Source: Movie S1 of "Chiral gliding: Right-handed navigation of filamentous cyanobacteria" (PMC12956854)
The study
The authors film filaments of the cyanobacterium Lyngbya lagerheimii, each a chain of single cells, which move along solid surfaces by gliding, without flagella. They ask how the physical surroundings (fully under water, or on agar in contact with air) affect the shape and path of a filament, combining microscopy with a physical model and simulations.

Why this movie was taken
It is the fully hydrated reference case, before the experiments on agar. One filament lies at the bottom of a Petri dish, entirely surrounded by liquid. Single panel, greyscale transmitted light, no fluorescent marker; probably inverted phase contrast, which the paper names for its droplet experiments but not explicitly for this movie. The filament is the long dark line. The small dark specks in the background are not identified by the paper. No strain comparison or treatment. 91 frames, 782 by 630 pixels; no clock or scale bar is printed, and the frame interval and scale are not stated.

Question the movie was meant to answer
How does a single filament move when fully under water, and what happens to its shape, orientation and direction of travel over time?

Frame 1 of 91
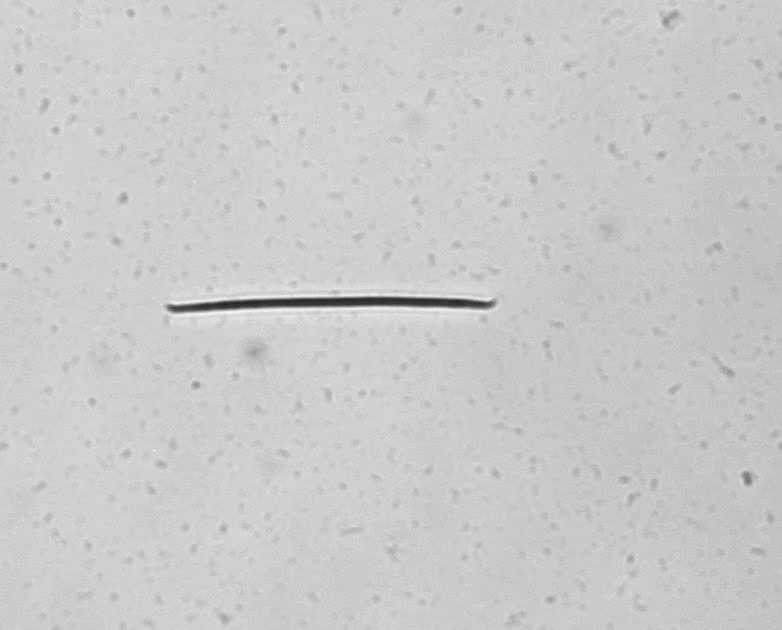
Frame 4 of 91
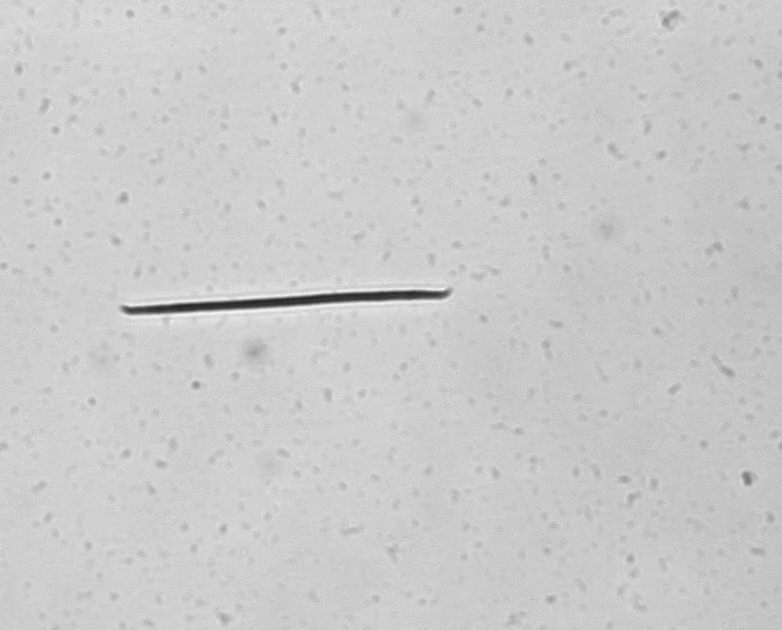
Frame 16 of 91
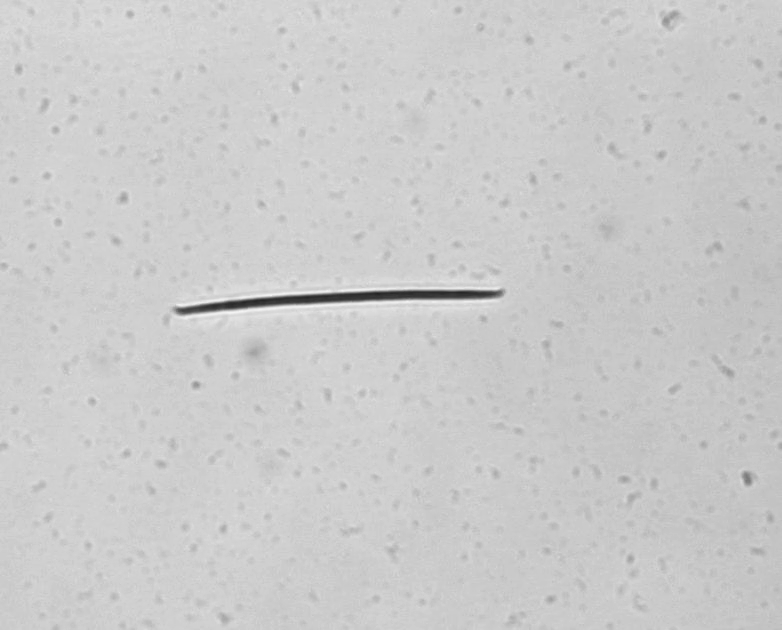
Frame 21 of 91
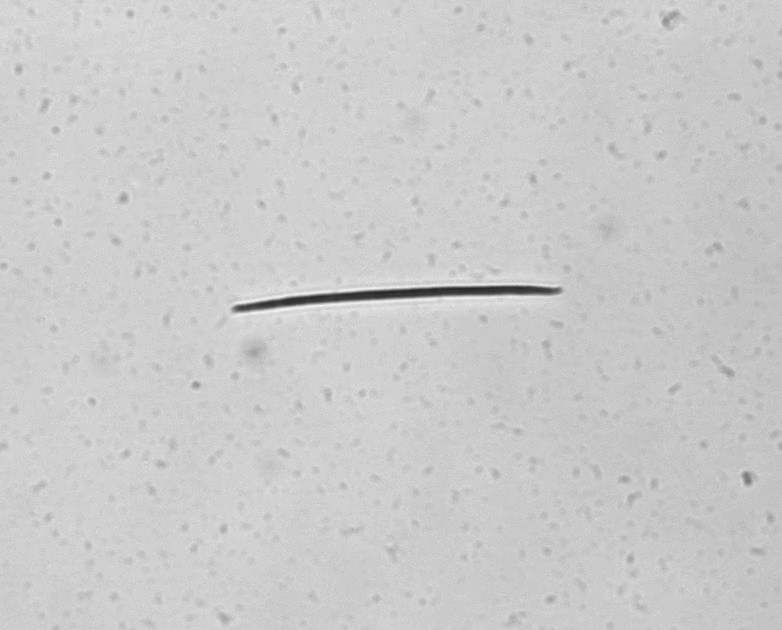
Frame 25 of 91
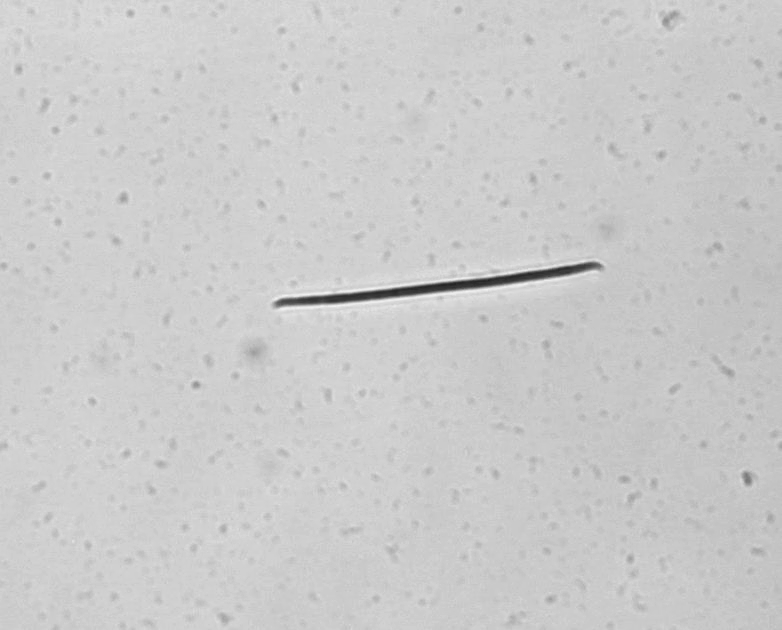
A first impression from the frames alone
The two travel directions seem to end differently: one fades before turning, the other turns from full speed. Seen: when the end hooked in frame 1 leads, pace falls from about one-twentieth of the length per frame after 10 to about one-thirty-fifth by 26-31, then comes the weak backward excursion at 34-37. The run resumed at 39 also slows, to a near-halt at 47-48. After 57 the pace falls again by 62-65. When the other end leads (1-8 and 49-56) the filament holds about one-twentieth per frame or slightly more and turns within one frame interval. My summary said reversals differ in quality; the added point is that the quality sorts by direction. Inference: the two polarities may not be equivalent, for example through fatigue of one set of motors, gradual loss of coordination from one end, or an environmental gradient. Only two events of each kind.

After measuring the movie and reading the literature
Slowing and turning do not sort by direction
A gliding bacterial filament seemed to fade before turning in one direction and to turn at full speed in the other, but a fifth turn that the first reading left out and a slowdown that recovered both break the pattern, and two other filaments from the same study slow in both directions.

A Lyngbya filament under water shuttles along its own axis. The first reader proposed that it fades before turning when one end leads but turns from full speed when the other leads, so that the two polarities may differ. The tests that would settle this, many filaments and a rotated dish, cannot be run on these files.

Part of the description holds. Rightward speed falls from 19 px/frame to about 10 after frame 9; the next rightward run nearly halts at 47-48; a third slows from 18 to 8-11. Leftward runs 1-8 and 48-56 hold about 15 and turn within one or two frames. On a shared stretch the latter is faster than rightward travel. Drift is negligible.

The sorting fails. There are five reversals, not four. The excursion at 33-37 is a leftward run that fades 8.6, 5.5, 2.3, 1.3 before turning, so only 2 of 3 leftward endings are abrupt. Of two rightward endings, one is a near-halt and one a turn from reduced speed; the third slowdown recovers to 20.9, the fastest step in the movie, without turning.

Two other filaments were measured. In Movie S2's droplet, late-to-early ratios were 0.73, 0.82, 0.94 one way and 0.73, 0.74 the other; in Movie S4, after drying, 0.60, 0.64 and 0.85, 0.64, 0.44. All ten runs slow, whichever end leads. Not every run behaves so: S2's last starts slowly and speeds up, and in S1 only three of six slow clearly. Surroundings differ, so this is no replicate of S1.

Such slowing is known. In Phormidium, velocity peaks after reversal and decays exponentially. In Fluctiforma, reversals are mostly quick but sometimes long, stops without reversal occur, and leading and trailing ends show no clear difference in dwell time. The source paper calls Movie S1 nonpolar gliding; its Fig. 1D shows two stills with all five reversals between them.

One side measurement bears on mechanism. Two of five shape modes repeat every 23 px of net advance across the reversals, as a rotating bent filament would show; three fail the stricter test and phase wanders. Rotation seems tied to advance, in line with the paper's screw-nut picture, but this does not say why speed falls.

What remains is a left-right difference in part of one movie, with end, direction and place confounded. Fatigue of one motor set, lost coordination and a gradient are untested. A lasting polarity is not supported.

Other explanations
1. Lasting inequality of the two ends, about 8%. For: L1 and L3 against R1 and R2. Against: L2 fades; R3 reaches the fastest step of the movie with the supposedly weak end leading; 0 of 2 other filaments. End identity cannot be separated from laboratory direction, as the filament never turns round.
2. Gradient or local one-sided drag, about 15%. For: R2 and R3 are both slow at x 510-570 and R3 speeds up beyond 590; slower rightward steps are more arched (pooled Spearman -0.48, n 41, neighbouring frames not independent; R1 -0.41, p 0.05; R2 -0.73; R3 0.0). Against: L3 crosses quickly while L2 is slow around x 494-506; R2 stalls near 588 where R3 accelerates.
3. Slime memory, faster on covered ground as in source Fig. 2F, about 5%. For: L3 is fast on covered ground. Against: R3 is slow on covered ground and fast beyond R2's limit.
4. Gradual loss of coordination among cells, about 8%. For: the slow fade at 34-37. Ends advance together, but single-cell forces were not measured, so not excluded.
5. Timing or drift artefact, under 4%. No drift or repeats; uneven intervals cannot be tested without a clock, but would not change which way the filament moves.

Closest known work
PMC4284469 (opened), Phormidium sp. KS on agar: velocity maximal immediately after each reversal, then exponential decline. Same: fast start then slowing. Differs: species, agar, much slower; it suggests forward and backward movement become asymmetric in longer filaments, without explaining it.
PMC12286601 (opened), Fluctiforma draycotensis on glass and under agar: reversals come with deceleration then acceleration, long-tailed dwell times, stops without reversal on glass, no clear difference in dwell time of leading and trailing ends. Same: mixed quick and slow turns. Differs: species; speed history not sorted by which end leads.
PMC12956854 (source, opened): nonpolar gliding, screw-nut rotation.
Left as new: only that slowing within a run also occurs in Lyngbya lagerheimii, in one filament per movie and not in every run.
PMC11178357, PMC3138769 and PMC4561352 were found but not opened.

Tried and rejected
Drift, repeated frames and length change as causes: rejected. Fixed place-dependent speed: rejected as a full account. Slime coverage: wrong sign for R3. Rotation phase: accounts for R2 0.24 of rightward speed (permutation p 0.0015) but 0.08 leftward (p 0.59), may reflect stepwise sampling, and cannot give the slow trend. Curvature as predictor: absent in R3. Left out of the run ratios: S2 frames 20-23 (mistracked), S2's partial first run and its last run (which speeds up first), S4's drying-phase first run and cut-off last run; these are stated under repeats. Five searches on reversal, speed asymmetry and kinetics gave no report of reversal style sorted by leading end; two (28, 29) were on polarity and rotation.

